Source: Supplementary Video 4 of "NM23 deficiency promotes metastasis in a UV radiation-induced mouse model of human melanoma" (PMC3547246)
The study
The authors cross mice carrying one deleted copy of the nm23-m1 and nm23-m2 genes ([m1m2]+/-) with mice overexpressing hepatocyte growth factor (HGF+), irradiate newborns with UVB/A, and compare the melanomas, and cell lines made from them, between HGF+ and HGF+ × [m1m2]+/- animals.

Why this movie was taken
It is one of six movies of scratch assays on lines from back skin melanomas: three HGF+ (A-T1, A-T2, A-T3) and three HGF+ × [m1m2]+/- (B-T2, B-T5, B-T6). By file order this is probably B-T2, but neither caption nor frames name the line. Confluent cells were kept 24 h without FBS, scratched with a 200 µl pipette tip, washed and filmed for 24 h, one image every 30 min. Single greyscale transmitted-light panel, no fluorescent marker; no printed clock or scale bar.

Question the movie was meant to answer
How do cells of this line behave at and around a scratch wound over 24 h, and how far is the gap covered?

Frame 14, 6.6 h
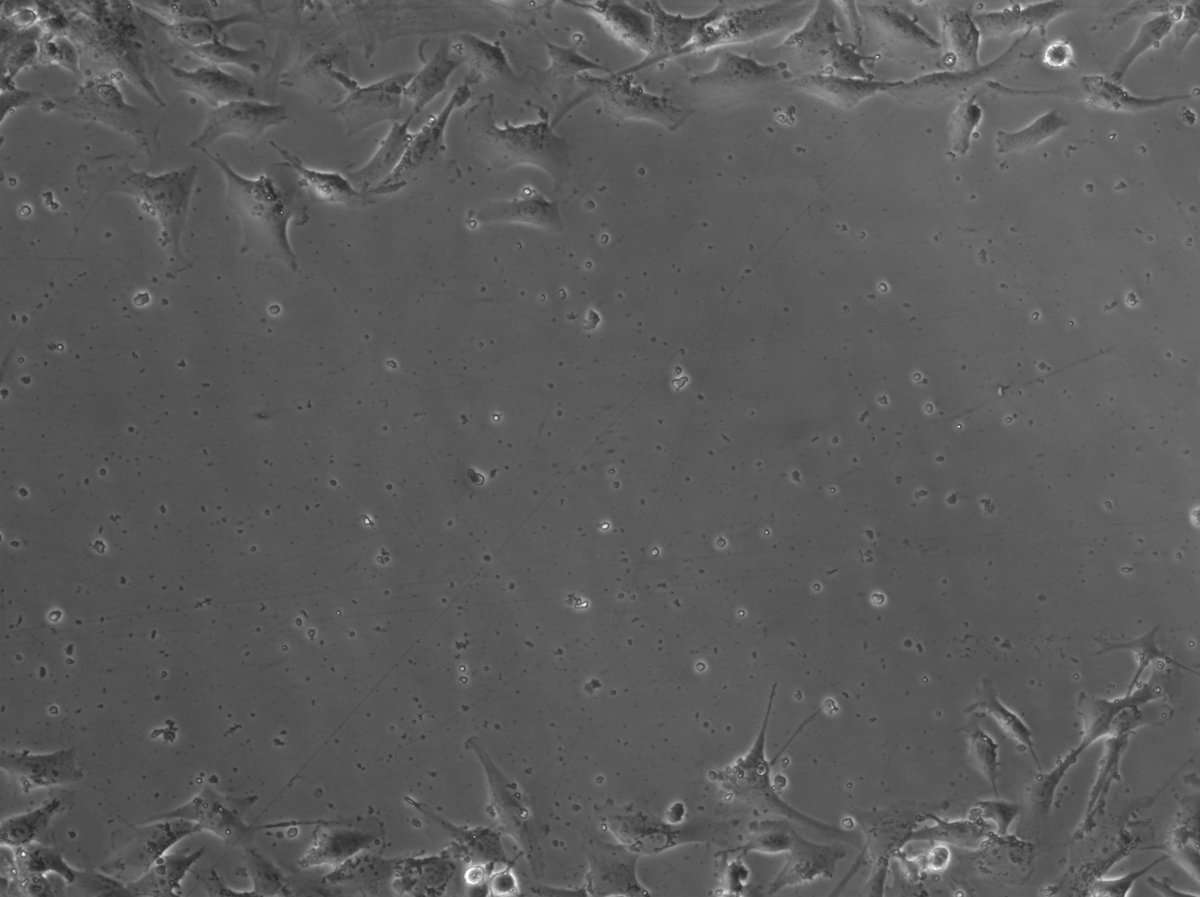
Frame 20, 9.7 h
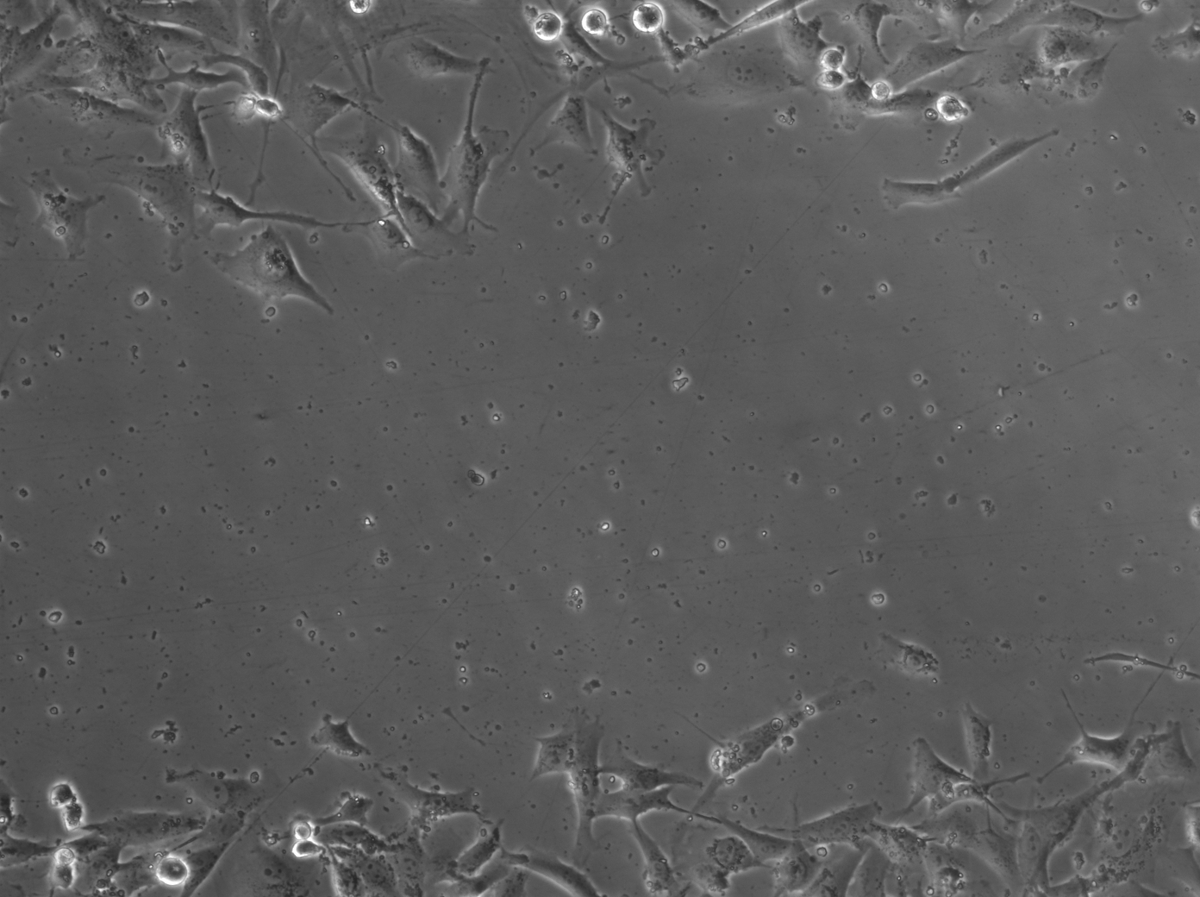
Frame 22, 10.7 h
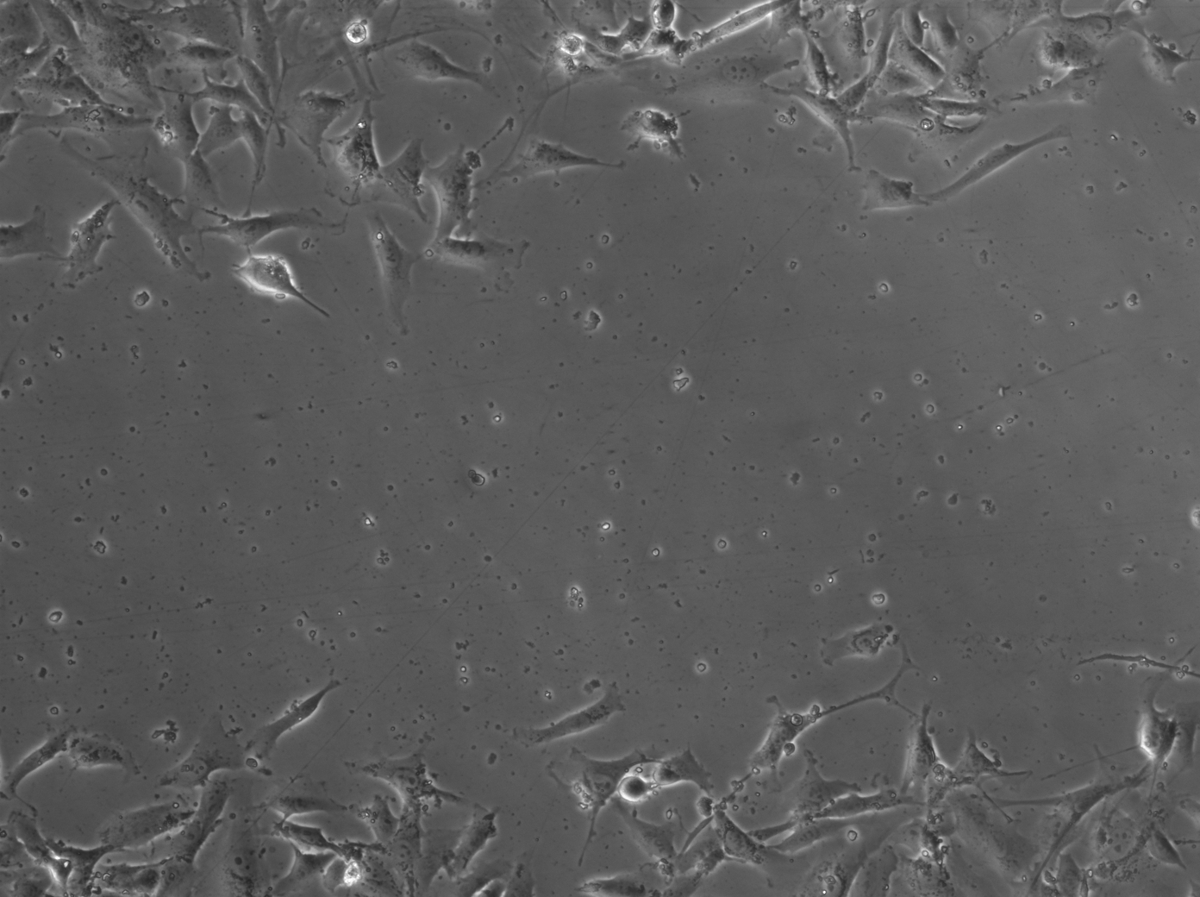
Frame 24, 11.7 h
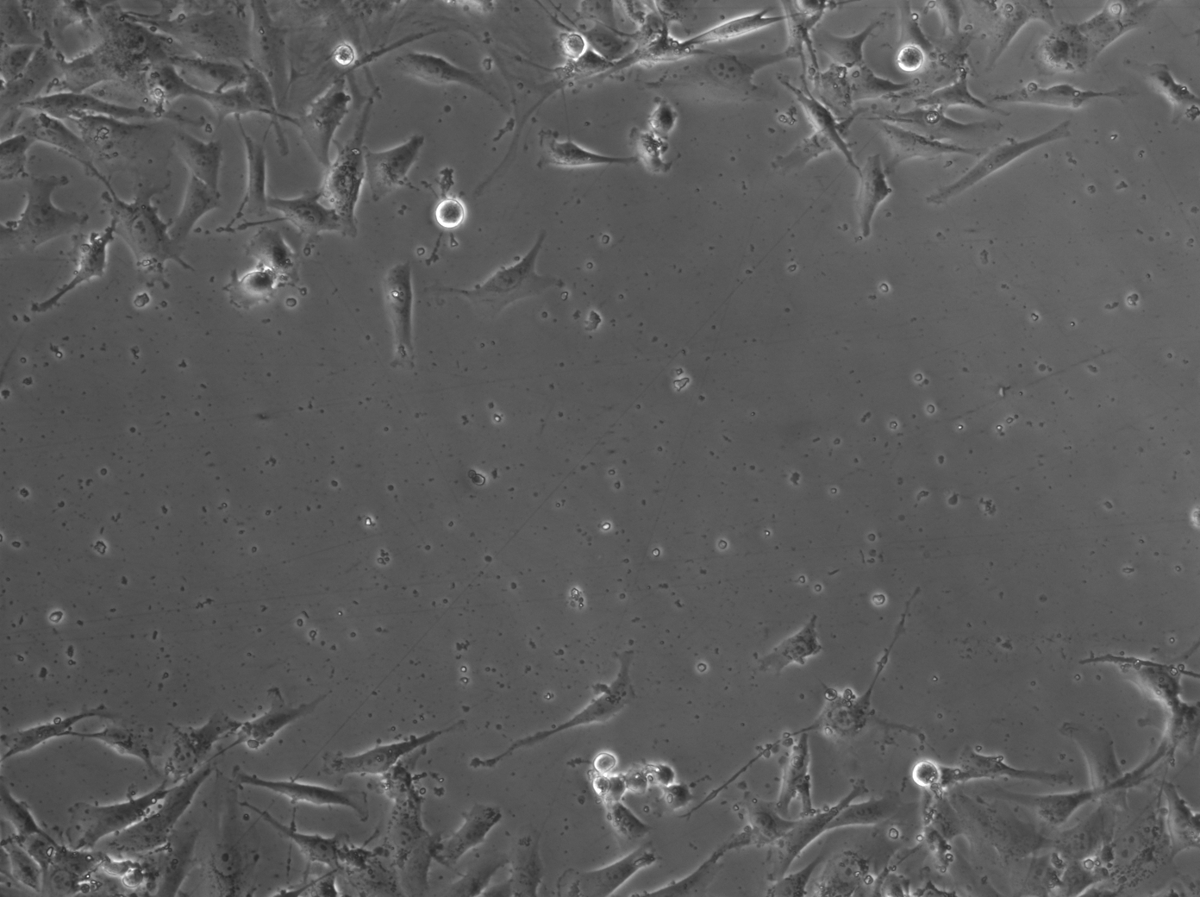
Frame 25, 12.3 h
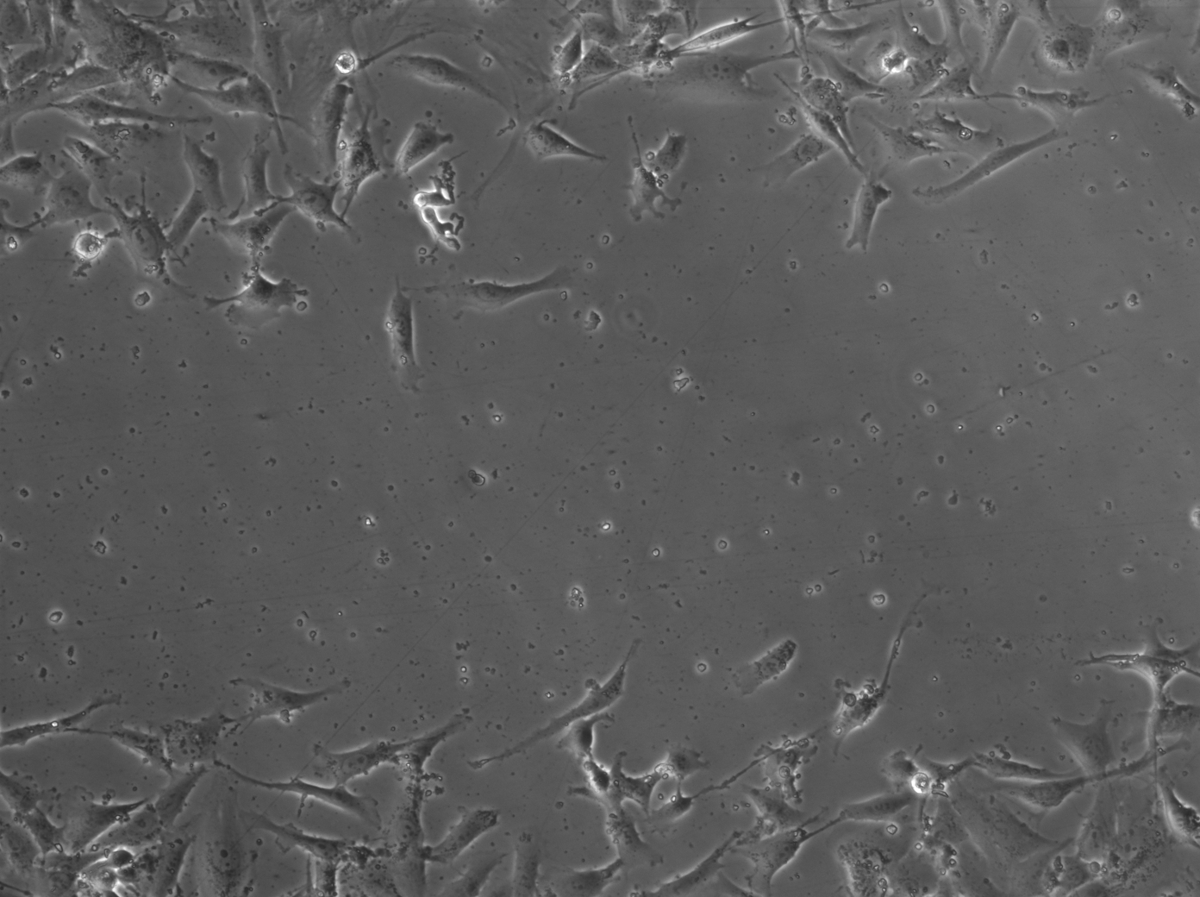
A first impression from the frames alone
Surge of mitotic rounding about 9-10 h after the scratch. Seen: round refractile cells are scarce for several hours, then numerous on both margins at 9.2-10.2 h. Several become touching pairs within one frame, so many are divisions. Established: serum removal can hold cells before S phase, and release can partly synchronise them. Inference: the wash or wounding may have released a cohort. About 9 h seems short for passage from early G1 to mitosis, so cells held in later S or G2 are worth considering.

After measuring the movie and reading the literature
Brief cluster of divisions in still-cycling melanoma cells
About nine to ten hours after the scratch, 13 melanoma cells rounded up as if to divide where about 5 were expected, but clusters at other times occur in sister movies, and dividing cells are seen in all six movies despite a day without serum.

No unscratched or washed-only well was filmed, so the cause of this surge cannot be tested. What can be checked is whether cells round up more often at 9-10 h, and whether that time is special.

They do in this movie. Round bodies number one to four per frame in frames 12-18, then 10, 9 and 10 in frames 19-21. Of 75 curated mitotic onsets, 13 fall in frames 19-21, against 4.85 expected from cell-covered area (scan p about 0.02). At least 6 of the 13 become touching pairs; the others are judged from rounding and re-spreading. Brightness and stage movement do not explain it.

Several measurements weaken it as a wave. Raw counts stay raised until about frame 34. A smaller group of 6 onsets comes at frames 9-11. Correcting for six movies raises p to about 0.12. Counting close neighbours as one event removes the peak, although this also merges unrelated cells in a crowded margin.

The time is not shared. None of the other five movies has a significant cluster at 9-10 h; MOESM12 is suggestive (11 against 5.0, p = 0.26). Two of five have clusters at other times before correction: MOESM9 at about 6 h and MOESM13 at about 18 h.

Serum release is not supported: the paper describes serum-free medium, scratching and a PBS wash, with no serum returned, and 8 mitoses precede the lull. One observation points the other way: MOESM8 has only 2 of 22 events before frame 25, as if that line resumed cycling late. Kin synchrony finds no support in the time-jitter test (12 close pairs against 10.3, p = 0.33), while pairs 250-400 px apart are marginally in excess (p = 0.048, uncorrected). That leaves room for a delay from handling, which I put at about 20%. Uneven timing among cells that were not fully quiescent remains the best inference, at about 60%.

Figure 5 shows no divisions, and I found no division count in the text read. The nearest paper opened, PMC8455172, already treats melanoma scratch closure as proliferation plus migration. What remains is a caution: cells described as 'rendered quiescent' show mitoses in 6 of 6 movies, with counts before frame 12 from 1 (MOESM8) to 12 (MOESM13). How much division contributes to gap closure was not measured, and genotypes were not compared, because optics and density differ.

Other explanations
1) Transient G2/early-mitotic delay from washing, handling or wounding, then catch-up: 0.2. For: low rate in f12-18, then peak; co-timed pairs 250-400 px apart in excess (44 vs 34.2, p = 0.048, one of four settings, uncorrected). Against: 8 mitoses in f3-11 precede the lull; timing differs between movies. Needed: scratched, washed-only and untouched wells; not available.
2) Sister/cousin or local synchrony: 0.1. For: burst cells lie close together (nearest neighbours mostly 42-107 px) and collapse to few clusters when merged. Against: no short-range excess on time-jitter in any of the six movies (main 45-90 px: 12 vs 10.3, p = 0.33). The p = 0.01 in a check used a biased null and is discarded. Needed: lineage tracking from before the movie; not possible.
3) Serum-release synchrony: 0.05. Against: no serum re-addition is described, assay medium 'low mitogenicity'; divisions before the burst. For: the delayed resumption in MOESM8 resembles a release from arrest, but that is another line and at 12 h.
4) Detachment, death or imaging artefact: 0.05. At least 6 of 13 become pairs and others re-spread; one long-lasting round blebby body from frame 20 was excluded.

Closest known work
PMC8455172 (opened, passages) is nearest: melanoma cells (human WM983C, FUCCI) in a scratch assay, invasion modelled as proliferation plus migration over 48 h. Same: melanoma cells cycle while the gap fills. Differs: growth medium, no serum-free pre-treatment, no mitotic burst in the passages read. PMC7018508 (opened, passages): cycle lengths correlate from sisters to second cousins in neuroblastoma and mouse ES cells. Same: a known source of co-timed division; differs: no wound, and kinship is unknown here. PMC3329488 and PMC10124155 (abstracts only): serum starvation synchronises somatic cells or puma fibroblasts; not melanoma, not a scratch movie. Left as new: only the timing of one cluster in one movie, and that mouse melanoma lines called quiescent divide in these movies. Searches covered titles and abstracts of open PMC papers only.

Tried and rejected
Blob and ring detectors serve the main movie but fail in relief-contrast movies, notably MOESM9; replaced by a transient local-contrast detector plus filmstrips, which recovers visible divisions in all six. A check printed nothing. Nearest-neighbour p of 0.01 rejected: its null ignores that cells occupied only the margins. Neighbour merging removes the peak; reported as evidence against, though it over-merges. Genotype comparison of mitotic rate rejected: optics, density and field differ. Sister lineages, FUCCI and unscratched controls could not be tested.

